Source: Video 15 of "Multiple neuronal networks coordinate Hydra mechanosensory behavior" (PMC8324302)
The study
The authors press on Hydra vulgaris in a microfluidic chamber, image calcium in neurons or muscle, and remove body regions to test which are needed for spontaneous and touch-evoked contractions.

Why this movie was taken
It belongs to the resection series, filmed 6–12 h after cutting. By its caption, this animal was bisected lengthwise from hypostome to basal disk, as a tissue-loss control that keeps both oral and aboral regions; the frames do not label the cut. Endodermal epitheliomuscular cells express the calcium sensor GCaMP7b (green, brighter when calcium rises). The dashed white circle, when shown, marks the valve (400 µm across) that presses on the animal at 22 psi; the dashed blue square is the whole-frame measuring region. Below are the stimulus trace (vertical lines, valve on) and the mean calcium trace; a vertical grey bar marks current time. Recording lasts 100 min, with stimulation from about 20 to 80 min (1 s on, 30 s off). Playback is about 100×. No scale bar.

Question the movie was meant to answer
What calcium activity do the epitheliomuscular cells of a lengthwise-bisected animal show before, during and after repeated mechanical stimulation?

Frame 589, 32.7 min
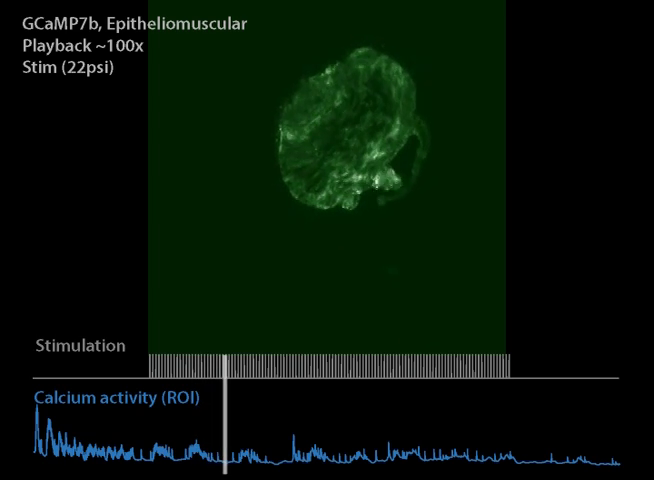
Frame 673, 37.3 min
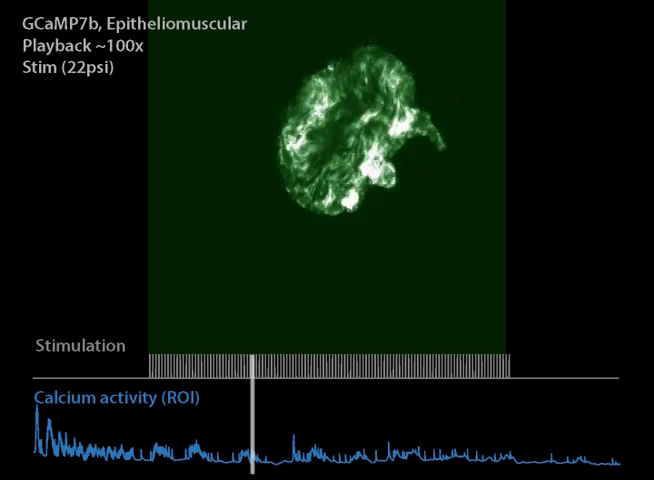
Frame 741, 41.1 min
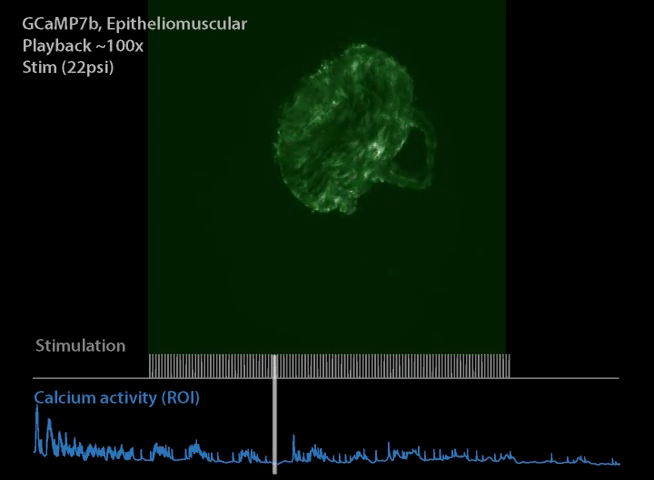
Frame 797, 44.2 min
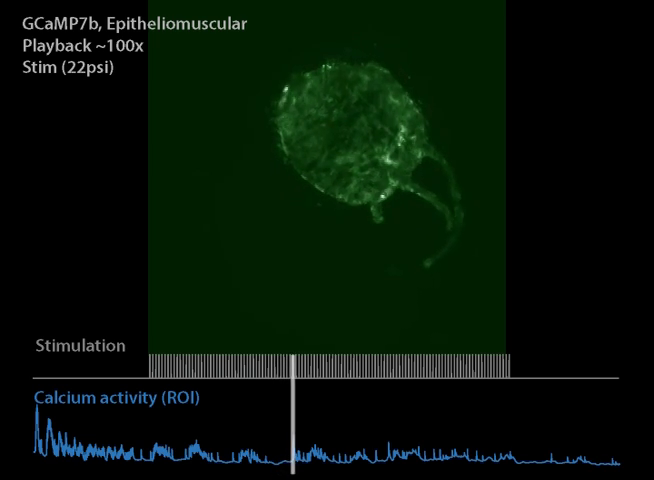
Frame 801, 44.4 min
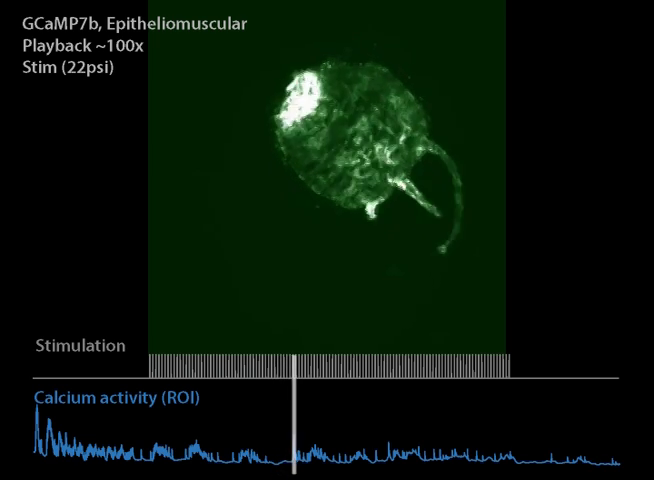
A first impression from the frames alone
The two ends of the half-animal repeatedly fire together while the tissue between them stays mostly dim. Seen: near 27.1, 35.6, 44.4, 47.3 and 60.7 min a bounded patch opposite the tentacles brightens with the knob and/or tentacle bases while the middle stays mostly dim. At 65.8 min the patch fires with the tentacle-side band. Several of these events open bouts. Known: coupled epithelium can conduct excitation, and nerve nets can carry signals over long distances. Inference: a wave conducted cell to cell should light the middle, so a nerve-net signal that crosses the middle without strongly recruiting endoderm is likelier. Endodermal recruitment may then occur mainly at privileged output sites at the two ends. Sampling of about 3 s per frame could hide a fast weak wave.

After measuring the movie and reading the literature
Half a Hydra's two ends flash together
In two lengthwise-halved Hydra, the gut-side muscle layer near the foot and near the tentacles sometimes lights up with calcium in the same frame, while the trunk between usually brightens too but less strongly; why is not tested here.

First, what could not be tested. Usable frames are 13.3 s apart, while the paper's own mean curves show endoderm peaking within about 1 s and fading over about 4 s. No onset order or wavefront can be seen, no neurons were imaged, and nothing was blocked. Whether nerve or epithelium carries the signal is therefore untested.

What is seen: in 6 of 6 named events the patch opposite the tentacles and some of the knob, tentacle bases or oral band are bright in the same kept frame, the last weakly. During the stimulated hour 7 of 17 patch upstrokes shared a frame with an oral upstroke, against 0.7 expected; the lower-left flank shared none. Decomposition found a patch-plus-oral component.

The "dim middle" is weaker than claimed. It holds in 3 of 6 events and cleanly in 1 (35.6 min). At 44.4 min, the most striking event, the middle doubled, much as the oral end did, and only looks dark beside a near-saturated patch. It rose also at 60.7 and 65.8 min. Other measurements went against a privileged pair: the patch correlates better with the middle (0.57) than with the oral end (0.32); 10 of 17 patch upstrokes had no oral partner; and the end-specific link was missing before stimulation, once the middle was removed, and after it. Three of six events open bouts.

A second bisected animal, never pressed, shows the foot and tentacle base flashing together in 4 of 4 frames, chosen at component peaks, but its trunk rose 45-90% each time. A whole animal shows a stronger trunk in 7 of 7 frames. These look like one graded, end-heavy contraction pulse rather than a silent trunk. Valve damage alone cannot explain the unpressed animal, though in the main movie the dim zone overlaps the valve and stimulus timing was unresolved. Footless and headless animals were seen only as summary maps.

I prefer uneven recruitment by end-located nerve circuits, as inference. Noro 2021 found peduncle neurons firing alone at the first spike of a burst and tentacle-base/neck neurons leading the body circuit. A fast epithelial wave with a faint trunk is not excluded.

The source paper averages the whole frame and does not report the pattern in what I opened; Fig 3 supplements 4 and 5 I know by caption only. The 2019 muscle map by Szymanski and Yuste could not be opened. What is left as new is modest: an end-heavy endodermal pattern in two bisected animals.

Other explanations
(1) A fast wave through coupled epithelium, with a weak trunk signal: for - trunk rises clearly in 3 of 6 events, in 4 of 4 video 14 frames and 7 of 7 video 5 frames, and a sub-second wave is invisible at 13.3 s; against - trunk only 0.03-0.13 at 641. About 25%; not excluded. (2) Tissue under the valve dim from thinning, damage or focus: for - the dim zone largely overlaps the valve; against - the same spot is bright in bouts (60-80 counts at several times during stimulation) and video 14 has no stimulation. About 8% as main cause. (3) Chance coincidence: against, 7 shared with 0.7 expected; for, no excess after stimulation and post-hoc ROIs. About 4%. (4) Glare, compaction or motion: against, flank flat (dF 0-5) in most events; body-shape change was not measured separately. About 3%. (5) Valve press exciting the patch nearby: stimulus timing could not be resolved; it cannot explain video 14 but may contribute to video 15, especially as the link is confined to the stimulated hour.

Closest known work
Nearest opened: PMC8144215 (Noro 2021; keyword passages). Same: peduncle neurons alone fire first at burst onset, and a tentacle-base/neck group leads the body circuit. Differs: neurons in intact animals, not endodermal muscle in halves. What is left as new: an end-heavy endodermal pattern in 2 bisected animals. PMC8324302 (source; opened): whole-frame endoderm only. PMC7452734 (passages): whole-body muscle imaging, no end-pair found in the passages read. PMC10770230 (passages): review; nerves can skip over epithelial cells, while nerve-free epithelium conducts about five times slower, so epithelial conduction is possible. PMC3882753 (Takaku 2014; opening only): innexin-2 in lower-body nerve cells. Szymanski and Yuste 2019, the endoderm/ectoderm muscle map, could not be opened and may already contain this.

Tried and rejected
Stimulus-phase folding: weak peaks near 31.2 s in video 15, and video 5, meant as the positive control, did not lock with the same method, so it decides nothing. Finer sampling through view_frames: only every 4th frame exists. Onset order and wavefront: not testable. A silent trunk as the general rule: rejected by the counts. Chance as the main cause: unlikely within 20-80 min. Expression or focus as the sole cause: unlikely.

